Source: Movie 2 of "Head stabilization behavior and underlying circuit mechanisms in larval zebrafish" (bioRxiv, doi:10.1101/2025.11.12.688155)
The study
The authors tilt larval zebrafish in pitch (head-up or head-down), film posture from the side, and study the muscles and neurons involved.

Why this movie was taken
It is an example trial with a head-down tilt. A 6-dpf larva is embedded on its side with the head held in 2% agarose; agarose behind the head was removed, leaving the trunk and tail free. The chamber is on a motorized rotation stage, which goes from horizontal to a 45° tilt (maximum velocity 25°/s). Transmitted infrared light, no fluorescent marker; genotype not stated for this fish. Left: raw view. Right: the same images rotated and registered on the head region, so the head stays in place. The two white lines with circles on the right appear to be the lines fitted to the dorsal head and trunk contours, used to measure the body bend angle. Recorded at 100 frames per second, played at real speed; no clock or scale bar.

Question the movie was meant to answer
Does body shape relative to the head change when the fish is tilted head-down, and if so how?

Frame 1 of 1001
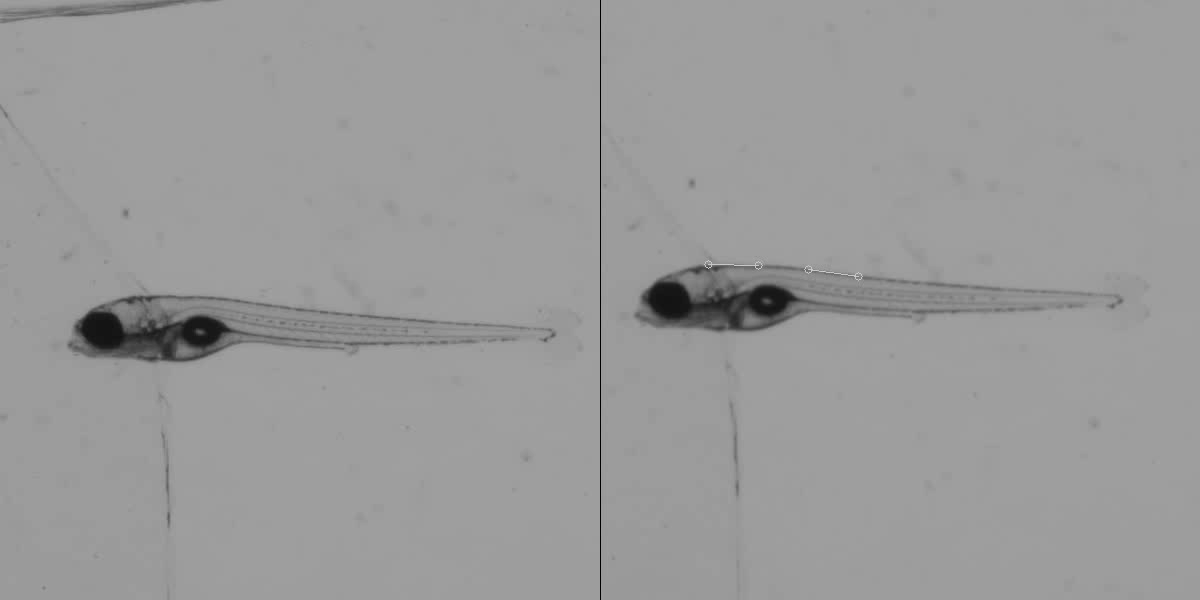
This 6-dpf zebrafish is a posture-control system at rest, with its head held in agarose and its trunk and tail free to bend. A larva senses pitch mainly through the utricle in each inner ear, where an otolith shifts under gravity and deflects hair-cell bundles. From other work, hair cells drive vestibular afferents, and brainstem vestibular and reticulospinal pathways carry tilt information to eye and spinal motor neurons. The segmented trunk muscles lie dorsal and ventral to the notochord, so unequal tone between them can bend the body in the pitch plane. In a free fish, such a bend could shift the centre of mass relative to the buoyant swim bladder and create a righting torque. The coming head-down tilt tests whether the larva recruits such a bend. With the head fixed, any bend must appear in the free trunk, though passive sagging must also be considered.

Now the larva is near horizontal and its swim bladder is inflated. The trunk and tail extend almost straight, with no swimming curvature. The dorsal trunk contour already slopes slightly ventrally relative to the head, so this is the baseline angle, not a response. One frame cannot show whether the muscles are actively holding it.

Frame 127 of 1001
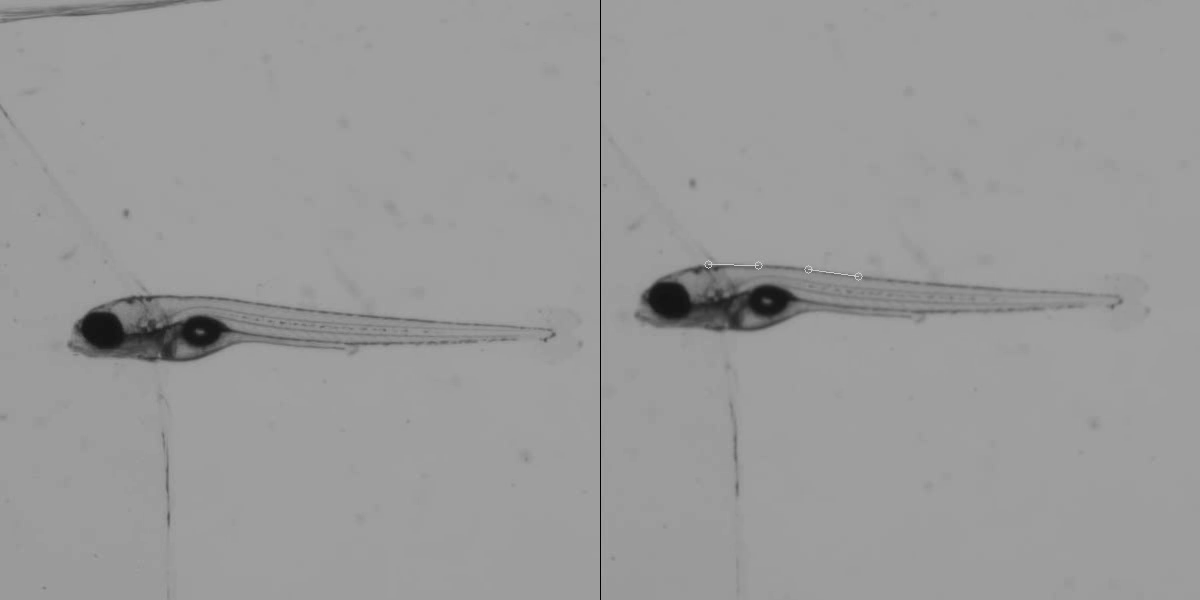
The larva holds a steady resting posture for about 1.3 seconds before the tilt begins, with no change in body shape and no swim bout. In the raw view the head keeps the same pitch, so the otoliths should be under a constant gravity load and the vestibular system has no new tilt to report. The dorsal trunk keeps the same slight ventral slope relative to the head, and the tail tip stays in place.

That stability makes the slope a usable baseline: any later bend should stand out against very little spontaneous drift. It also argues against ongoing sagging of the free trunk at this orientation. It does not reveal whether the balance is passive, set by body stiffness and the near-neutral support of water, or includes steady tonic drive to slow muscle, because both would look equally still.

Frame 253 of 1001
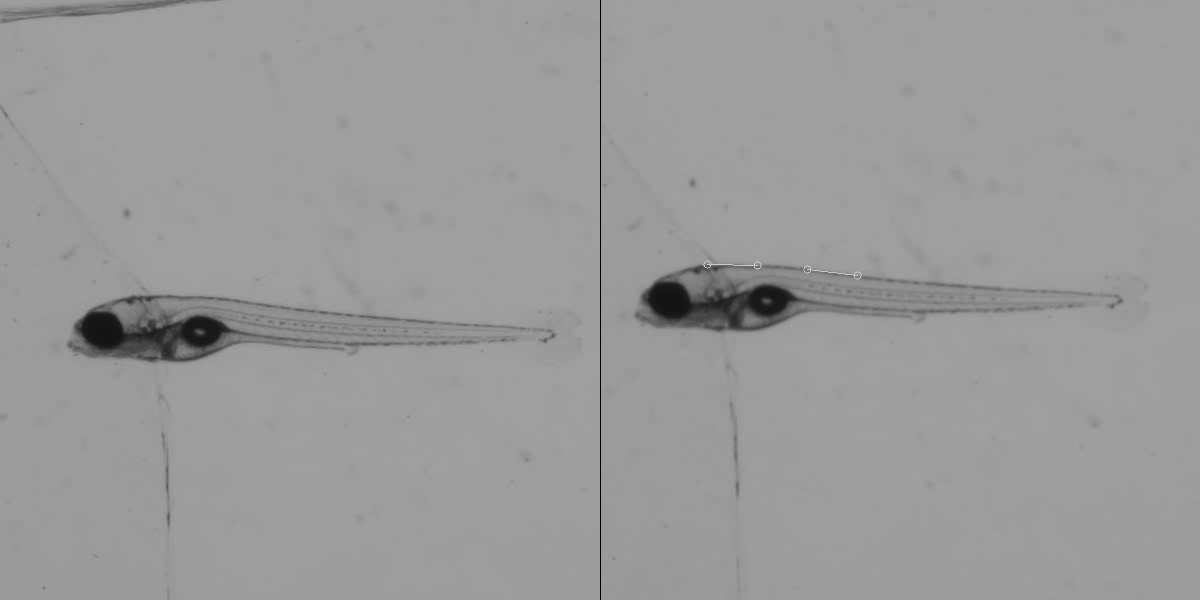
The larva keeps its resting posture for another 1.26 seconds, extending the quiet baseline to about 2.5 seconds. The head has not pitched, so the utricles still report an unchanged gravity direction, and the trunk and tail neither bend nor swim. The dorsal trunk's slight ventral slope stays the same to within the small jitter of the fitted lines.

Freely swimming larvae of this age typically make a bout about every second or so. This fish's longer pause probably reflects the restrained head, though one trial cannot show that. For posture, the pause means that any passive settling of the free trunk at this orientation is already complete, and that no swim bout has just ended whose after-effects could be mistaken for a tilt response. Whether slow muscle is tonically active remains open.

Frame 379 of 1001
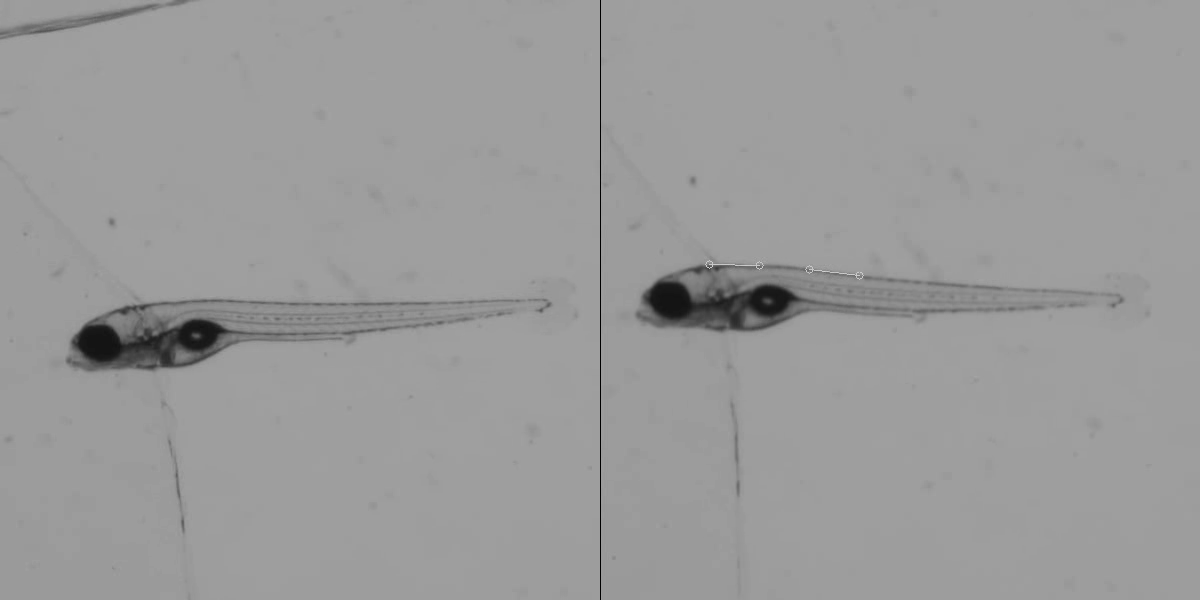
The head-down tilt has now begun, and the larva is so far carried along as one stiff unit without bending. After staying level until about 3.2 to 3.4 seconds, the head dips slowly and then faster, reaching roughly 6° nose-down. Relative to the head, the dorsal trunk slope and tail tip are unchanged, and there is no swim bout.

Gravity should now pull each utricular otolith slightly toward the nose, shifting hair-cell signalling. In other work, the semicircular canals of larvae this small respond poorly to rotation, so the otolith organs probably carry most of this signal.

The tail's lack of lag suggests that body stiffness, or water turning with the chamber, keeps drag from bending it appreciably. Vestibulospinal conduction is fast, so the absent bend probably means the tilt is still too small or brief to build visible muscle force, although weak muscle activity could go unseen.

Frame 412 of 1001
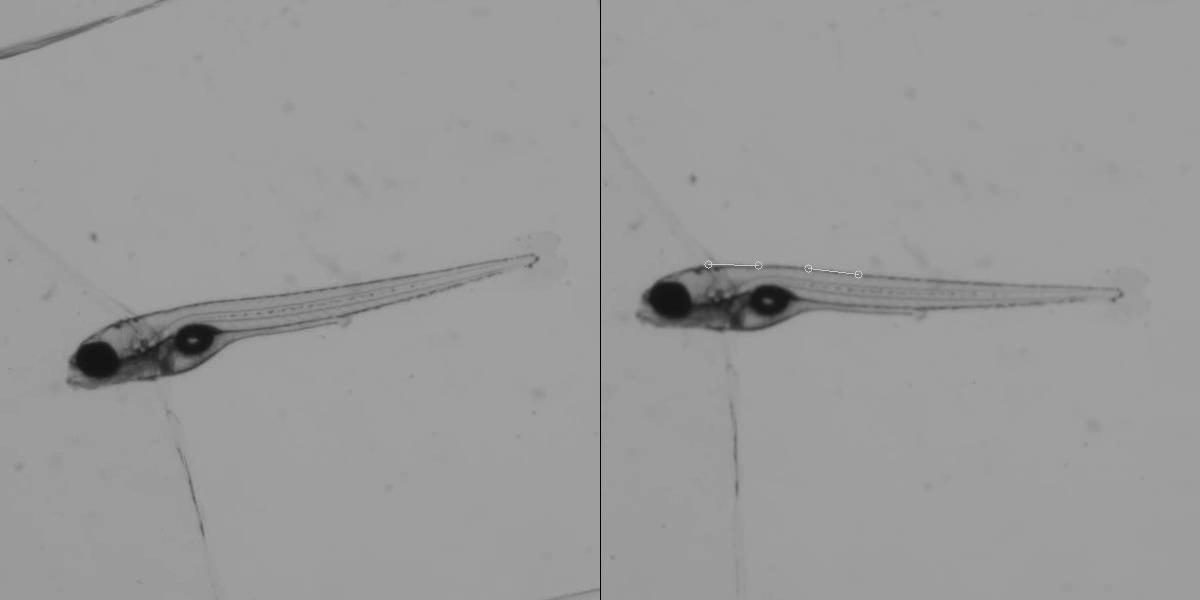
The larva starts a dorsal bend as the nose-down tilt continues at close to the stage's top speed, bringing the head to roughly 12°. The bend begins at about 3.8 s, half a second after the tilt started and with the head only about 5° down. By this frame the trunk and tail have turned about 1.2° dorsally relative to the head, and the dorsal trunk slope has flattened by a similar amount. The agarose edge and the head turn together, so the head is not slipping in its mount.

The direction favours muscle action. Gravity would sag a dense tail ventrally, and drag from lagging water would push it the same way, yet the tail goes the opposite way. Utricular hair cells are probably now driving brainstem commands that raise dorsal (epaxial) tone on both sides or lower ventral tone. Vestibulospinal neurons are one candidate route, since in larval wiring maps they receive mostly input tuned to nose-down tilt (PMC9420129). The slow, smooth drift without side-to-side beating suggests graded postural drive, not a swim bout, but so small a shift needs confirming as the tilt grows.

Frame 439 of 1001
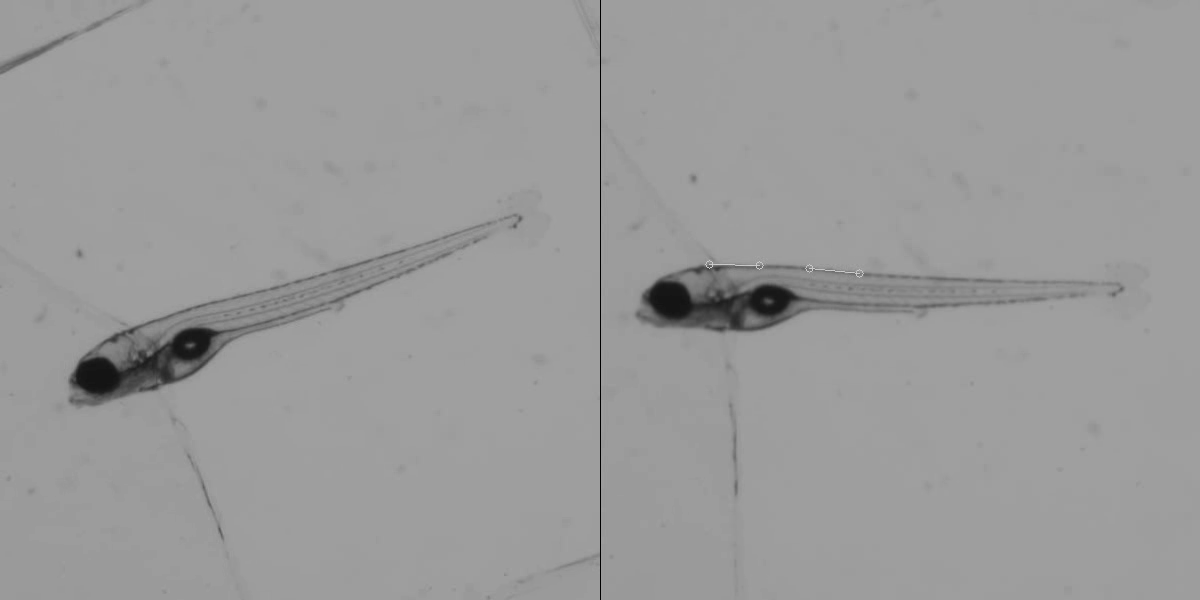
The larva continues bending dorsally as the tilt deepens, so the earlier small drift now looks like a real postural response. Over 0.27 s the head pitches from roughly 12° to 19° nose-down, and relative to it the trunk and tail turn dorsally by about another 1.3°, to about 2.5°, without side-to-side beating. The trunk behind the swim bladder turns by the same angle as the tail, so the bend lies at or just ahead of the swim bladder and everything behind it is carried as one stiff piece. The fitted trunk line flattens by about a degree, in agreement.

Tilting also lessens gravity's pull across the body, so passive relief of sag would lift the tail dorsally too. At 19° that load falls only about 5%, too little to explain about 2.5° in a body that began nearly straight, so muscle remains the better explanation. Growing utricular drive is probably recruiting slow muscle in a dorsal-ventral imbalance. In a free larva, such a bend could help raise the nose.

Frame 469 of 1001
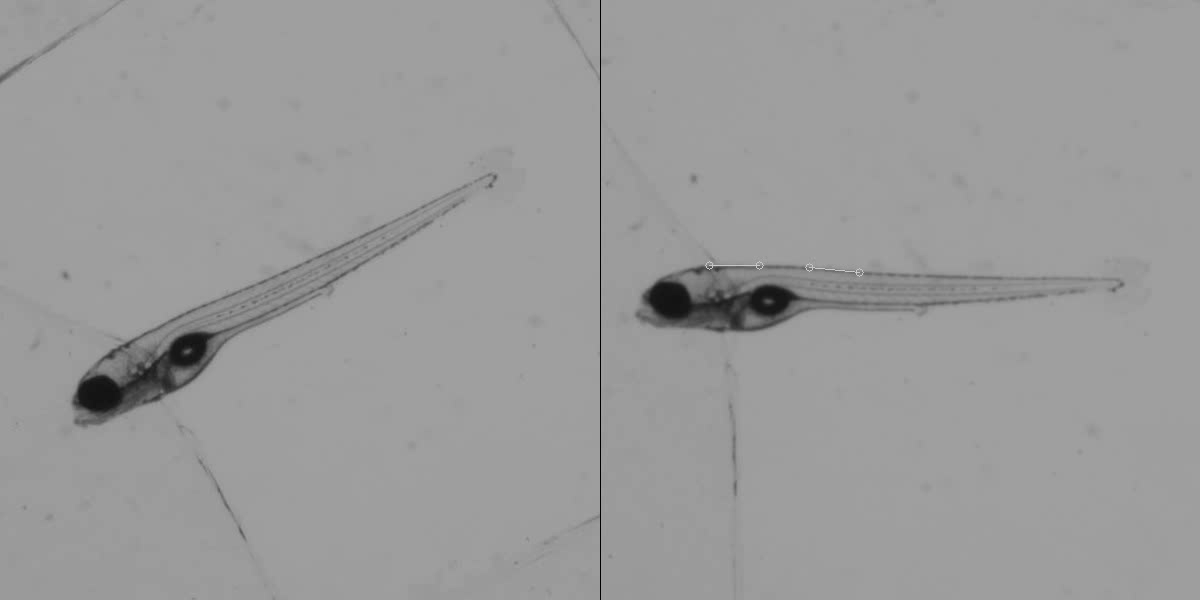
The larva keeps bending dorsally at a fairly even pace: as the head pitches from about 19° to about 26° nose-down over 0.3 s, the trunk and tail turn dorsally by about another degree relative to the head, to about 3.6°. Trunk and tail still turn through the same angle and stay straight, which keeps the bend at the level of the swim bladder, and the fitted trunk line flattens a little further. There is no rhythmic beating or swim bout.

The bend grows with tilt at near-steady speed, as expected if utricular afferents signal head angle and brainstem drive recruits slow muscle in proportion. A velocity signal acting on slowly contracting muscle could look the same; the hold after rotation should help separate them.

Passive unloading does not fit well, because the sideways gravity load has fallen only about 10% while the bend has reached several degrees. Fading water drag could also let a deflected tail recover dorsally, but no earlier ventral deflection was seen, so active posture remains more likely.

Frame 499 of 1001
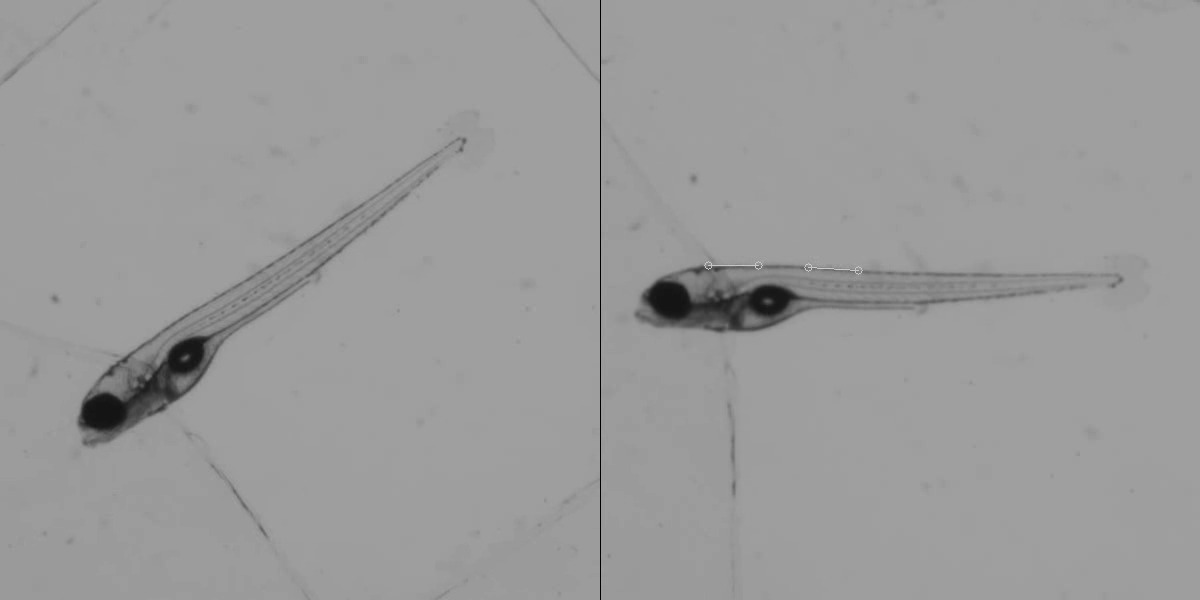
The larva keeps adding dorsal bend as the tilt deepens, and the bend is now plain at the level of the swim bladder. While the head pitches from about 26° to roughly 34° nose-down over 0.3 s, still near the stage's top speed, the trunk and tail turn dorsally by nearly another degree relative to the head, to about 4.5°. The fitted dorsal trunk line flattens by about a degree as well. The tail behind stays straight and does not beat.

Passive unloading now looks weak for the whole response. The sideways gravity load has fallen only about 17%, so if bend scales with load, about 4.5° of lift would need roughly 26° of initial sag, far more than the nearly straight resting body allows. Continued utricular drive, probably shifting slow-muscle tone dorsally, fits better, although no muscle or neural activity is visible here.

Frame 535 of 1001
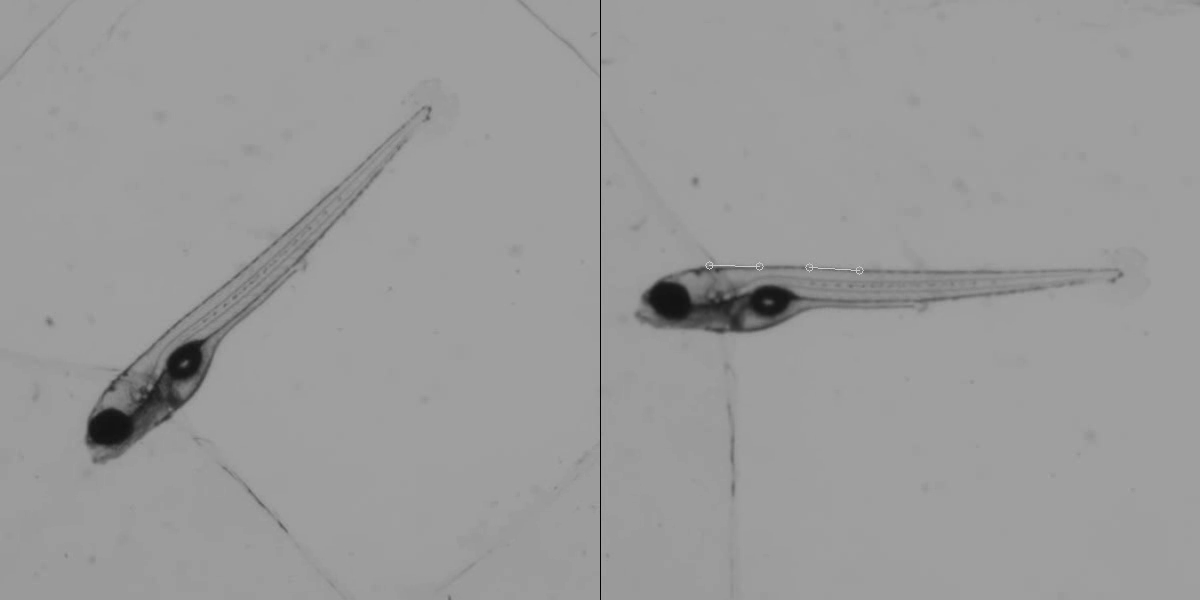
The larva keeps bending dorsally as the rotation nears its end, taking the head from about 34° to about 41° nose-down over 0.36 s and slowing in the last 0.1 s or so. Relative to the head, the trunk and tail turn dorsally by about another 1.3°, to about 5.8°, with no beating, and the tail is still carried straight by a bend at the swim bladder.

The time course now argues against passive unloading. The loss of sideways gravity load accelerates with tilt and should make this step about four times larger than the first one through a similar angle, yet the two are about equal. Gravity's shear on the utricle grows much more evenly, so graded otolith drive to slow muscle fits better, probably through brainstem pathways. Bending that continues as rotation slows fits a head-angle signal, but slow muscle or easing drag could also outlast the fastest rotation, so the hold remains the key test.

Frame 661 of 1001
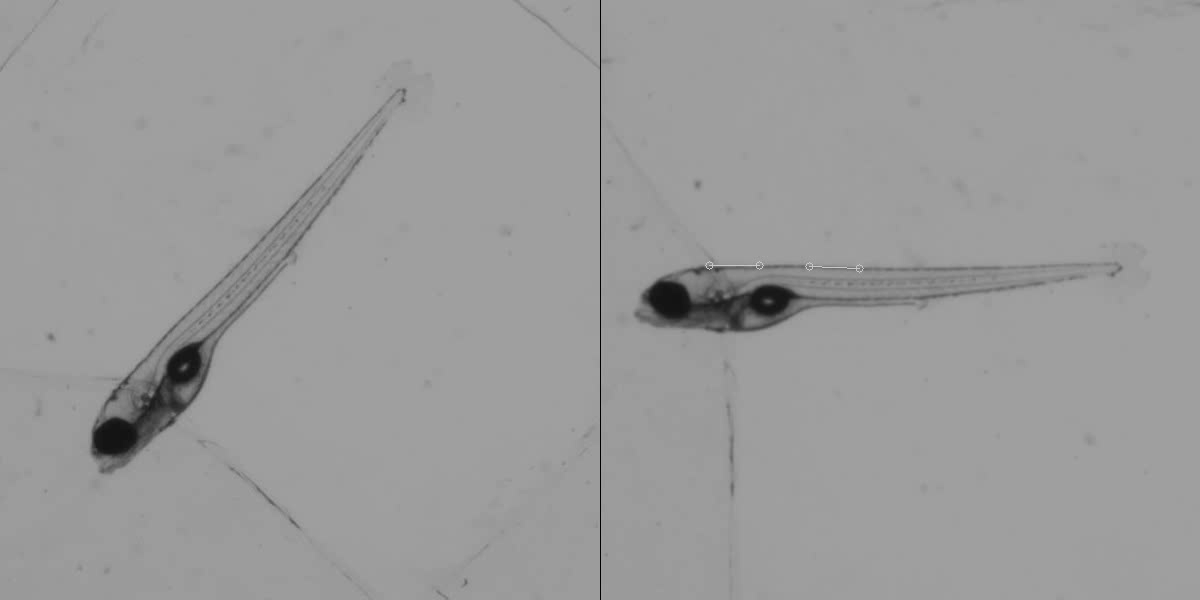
The larva finishes its dorsal bend as the stage stops, then briefly holds it, so the posture outlasts the movement that triggered it. The head settles at 45° nose-down by about 5.8 to 5.9 s. Relative to it, the trunk and tail turn dorsally by a further 1.2°, reaching a peak of about 7° at about 5.9 s, and stay within about 0.1° of it through 6.6 s with no beating or swim bout. The fitted trunk line is at its flattest, more than 5° flatter than at rest, and the straight tail again places the bend at the swim bladder.

This hold favours a head-angle signal. Gravity keeps the utricular otoliths displaced after rotation ends, so afferent drive could sustain slow-muscle tone through the brainstem. Water drag should have faded, and a brief velocity signal should be decaying, unless neural circuits store it or slow muscle outlasts it. The hold alone does not exclude passive unloading, but a sideways load reduced by only about 29% at 45° would need roughly 24° of initial sag to explain about 7° of lift.

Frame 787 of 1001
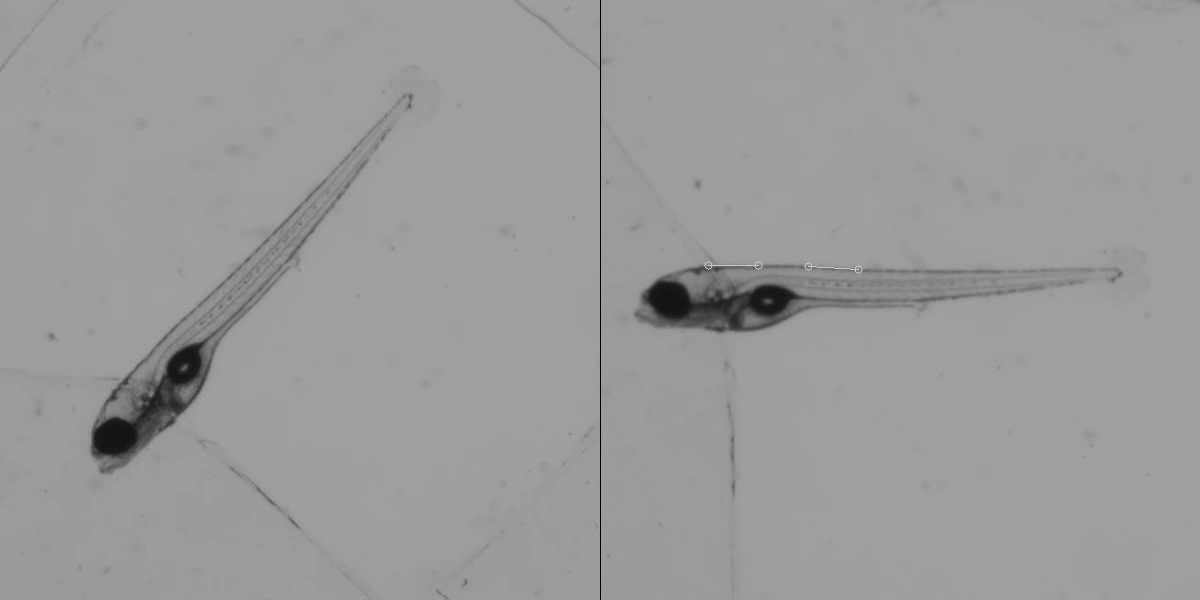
The larva is now partly relaxing its dorsal bend although its head stays at 45° nose-down. Over about 1.26 s the trunk and tail turn back ventrally by about 1.4° in both the raw and head-registered views, giving up about a fifth of the lift. The fitted trunk line steepens by about a degree, and there is no beating or swim bout. The response therefore has a sustained part and a slowly fading one. The larval body-bend reflex to roll behaves in the same way, declining once the tilt is held but staying above zero (PMC10006170).

The ventral return argues further against passive unloading: gravity's load on the body is constant, so tissue relieved of sag should stay put or creep dorsally. Falling muscle drive fits better. Adaptation is a good candidate, because in other larvae the calcium response of utricular ganglion neurons decays slowly to about half during a held tilt (PMC9772181). A rotation-related component could also be decaying, slow-muscle force could be fading, and dying water motion could contribute a little.

